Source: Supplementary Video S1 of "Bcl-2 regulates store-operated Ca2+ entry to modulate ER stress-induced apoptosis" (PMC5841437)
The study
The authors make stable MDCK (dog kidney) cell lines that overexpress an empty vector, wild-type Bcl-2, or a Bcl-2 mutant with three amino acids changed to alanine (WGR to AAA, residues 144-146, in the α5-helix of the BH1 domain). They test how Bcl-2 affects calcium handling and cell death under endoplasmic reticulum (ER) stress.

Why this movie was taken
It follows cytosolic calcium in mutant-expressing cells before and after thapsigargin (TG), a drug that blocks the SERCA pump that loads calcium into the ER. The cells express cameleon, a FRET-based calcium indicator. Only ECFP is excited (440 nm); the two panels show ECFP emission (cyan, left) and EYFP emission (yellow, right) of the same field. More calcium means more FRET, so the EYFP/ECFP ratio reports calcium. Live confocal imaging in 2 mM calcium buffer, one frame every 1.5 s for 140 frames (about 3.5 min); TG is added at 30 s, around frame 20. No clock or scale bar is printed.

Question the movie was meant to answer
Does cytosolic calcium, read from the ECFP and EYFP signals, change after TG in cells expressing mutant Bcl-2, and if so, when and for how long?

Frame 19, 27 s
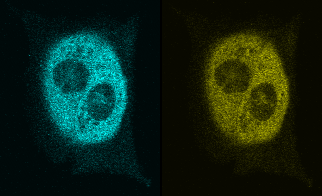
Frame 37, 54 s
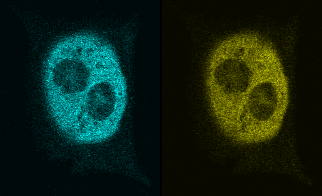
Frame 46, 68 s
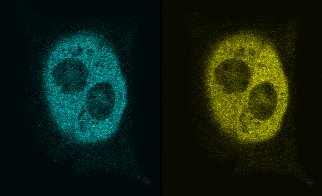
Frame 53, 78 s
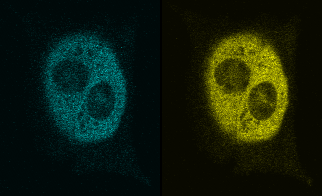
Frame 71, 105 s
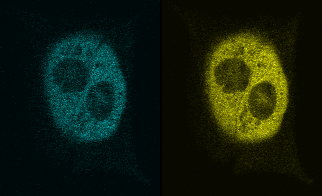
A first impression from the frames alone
A directional calcium front travels along one cell while SERCA is being blocked. Seen: the steepest opposite ECFP/EYFP shift passes from the upper lamella at about 64 s to the lower end at about 76-78 s, so about 13 s separate the two ends. Established: passive ER leak exposed by TG would be expected to rise broadly wherever ER is present, whereas a front suggests local regeneration or a graded stimulus. Inference: leaked calcium may have sensitised IP3 receptors region by region, or store-operated entry may have switched on progressively. TG arriving from one side remains a strong alternative. If regenerative, release channels would still be working in cells carrying the mutant Bcl-2.

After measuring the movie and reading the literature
Calcium surge sweeps down one drug-treated cell
In one kidney cell treated with a drug that stops it storing calcium, free calcium first crept up almost everywhere together and then surged from one end to the other over about eight to ten seconds; entry from outside is the likeliest source but was not tested here.

Tests that would decide the cause - calcium-free bath, Orai or IP3-receptor blockers, reversed drug delivery - do not exist for this movie. What follows is one strongly graded cell out of two, in one recording; the second movie is the same data.

Thapsigargin stops calcium being pumped back into the ER. Calcium leaks out, and the empty ER then opens channels at the cell surface. The first reader saw calcium rise as a front along the cell with the lower nucleus. That front is real. The half-rise of the EYFP/ECFP ratio moves steadily from 64.6 s at the top to 72.8 s at the bottom, whereas a synthetic uniform rise with the same noise gives 0.04 +/- 0.34 s. It survives background changes and restriction to bright pixels, and is even across the cell's width. The claimed 13 s is nearer 8-11 s. The neighbouring cell shows the same direction but only about 2 s.

The lag grows during the rise. In the right cell it is 1-2 s early and 8-9.5 s at 80% of the rise. I first took the early phase to be simultaneous; the finer test shows a small lag, so the phases are not cleanly separate. Drug arriving late at the bottom should shift the whole curve equally, and that fits worse than shifting only the second phase. Yet both cells start at the top, so a small delivery bias amplified by a threshold remains open.

The paper's population data point to entry from outside. Mutant cells release little calcium without external calcium (Fig 5a), reach about 1,500 nM with it (Fig 6c), and rise strongly when calcium is restored (Fig 7b). I infer a nearly uniform leak followed by entry beginning at the upper pole. How it spreads is unsettled. The front flattens, as diffusion would produce, but a fixed source with diffusion fits worse than a front switching on progressively (chi2 434-459 against 384-401). Fig 7a shows STIM1 around the whole periphery, which does not support a single pole. A release wave is disfavoured, not excluded.

The paper reports amplitude and duration only. A Fig 6a panel contains the gradient without comment. Polarised entry machinery and spillover of entry when SERCA is blocked are known. What is left is the timing in one cell. Without vector or wild-type movies, nothing links it to the Bcl-2 mutation.

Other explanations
1. TG or store depletion reaching the upper side first (about 0.25). For: 2 of 2 cells start at the top; a 1-2 s early lag exists; delivery direction is not reported in the passages read. Against: the lag grows from 1-2 to 8-9.5 s; delaying the whole curve fits worse than delaying only the second phase (BIC 593 against 515); adjacent cells differ by about 4 s at equal height in the middle of the field. A small delivery bias amplified by an entry threshold stays open.

2. Regenerative IP3-receptor release wave (about 0.15). For: the moving switch-on is the best fit and IP3R3 and an ATP response are present (Fig 5b, c). Against: the front is slow and flattens; mutant stores release little with TG (Fig 5a); release without re-uptake does not readily give the sustained plateau.

3. Sensor nonlinearity alone (about 0.04). It changes how the lag is spread over thresholds (ratio against FRET fraction), but cannot create different times in bins with similar resting and plateau values.

4. Focus, drift, background or scan order (about 0.02). Null and offset tests exclude them.

5. Spread from an unseen neighbour above (about 0.04). Not testable in this field.

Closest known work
PMC5841437 (opened, source; nearest): same recording, large store-operated entry in mutant cells. Differs: no subcellular timing reported; the gradient is only visible in one Fig 6a panel.

PMC8158756 (opened, passages; review): STIM1 and Orai1 enriched at the leading edge of migrating cells and polarised calcium signals. Differs: migrating cells; no TG-evoked end-to-end sweep in the passages read.

PMC6060099 (opened, passages): with SERCA blocked by TG, entry reaches the bulk cytosol as a large rise, whereas active SERCA confines it. Differs: HeLa cells, no front in the passages read.

What is left as new: only the timing in one cell - a lag that grows from 1-2 s to 8-9.5 s along its length. Endothelial edge-initiated calcium waves are a memory lead, not found by a check. Ten searches found no matching report, which is weak evidence of absence.

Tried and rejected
- Uniform rise: rejected.
- Perfectly simultaneous early phase: my first reading (FRET fraction 25% at 56-57 s in all bins), withdrawn after a check found a 1-2 s early lag, up to 3.5 s at 30% of the ratio.
- Whole-curve delay: worse than second-phase delay.
- Fixed front width: not constant, 0.5 s at the tip and 2-3.5 s elsewhere.
- Fixed top source plus diffusion: rerun with more starts, still worse than a moving switch-on.
- Outer-edge before junction-side entry: no difference.
- Single-channel half-times: noisy, smaller lag.
- S2 as a repeat: same data.

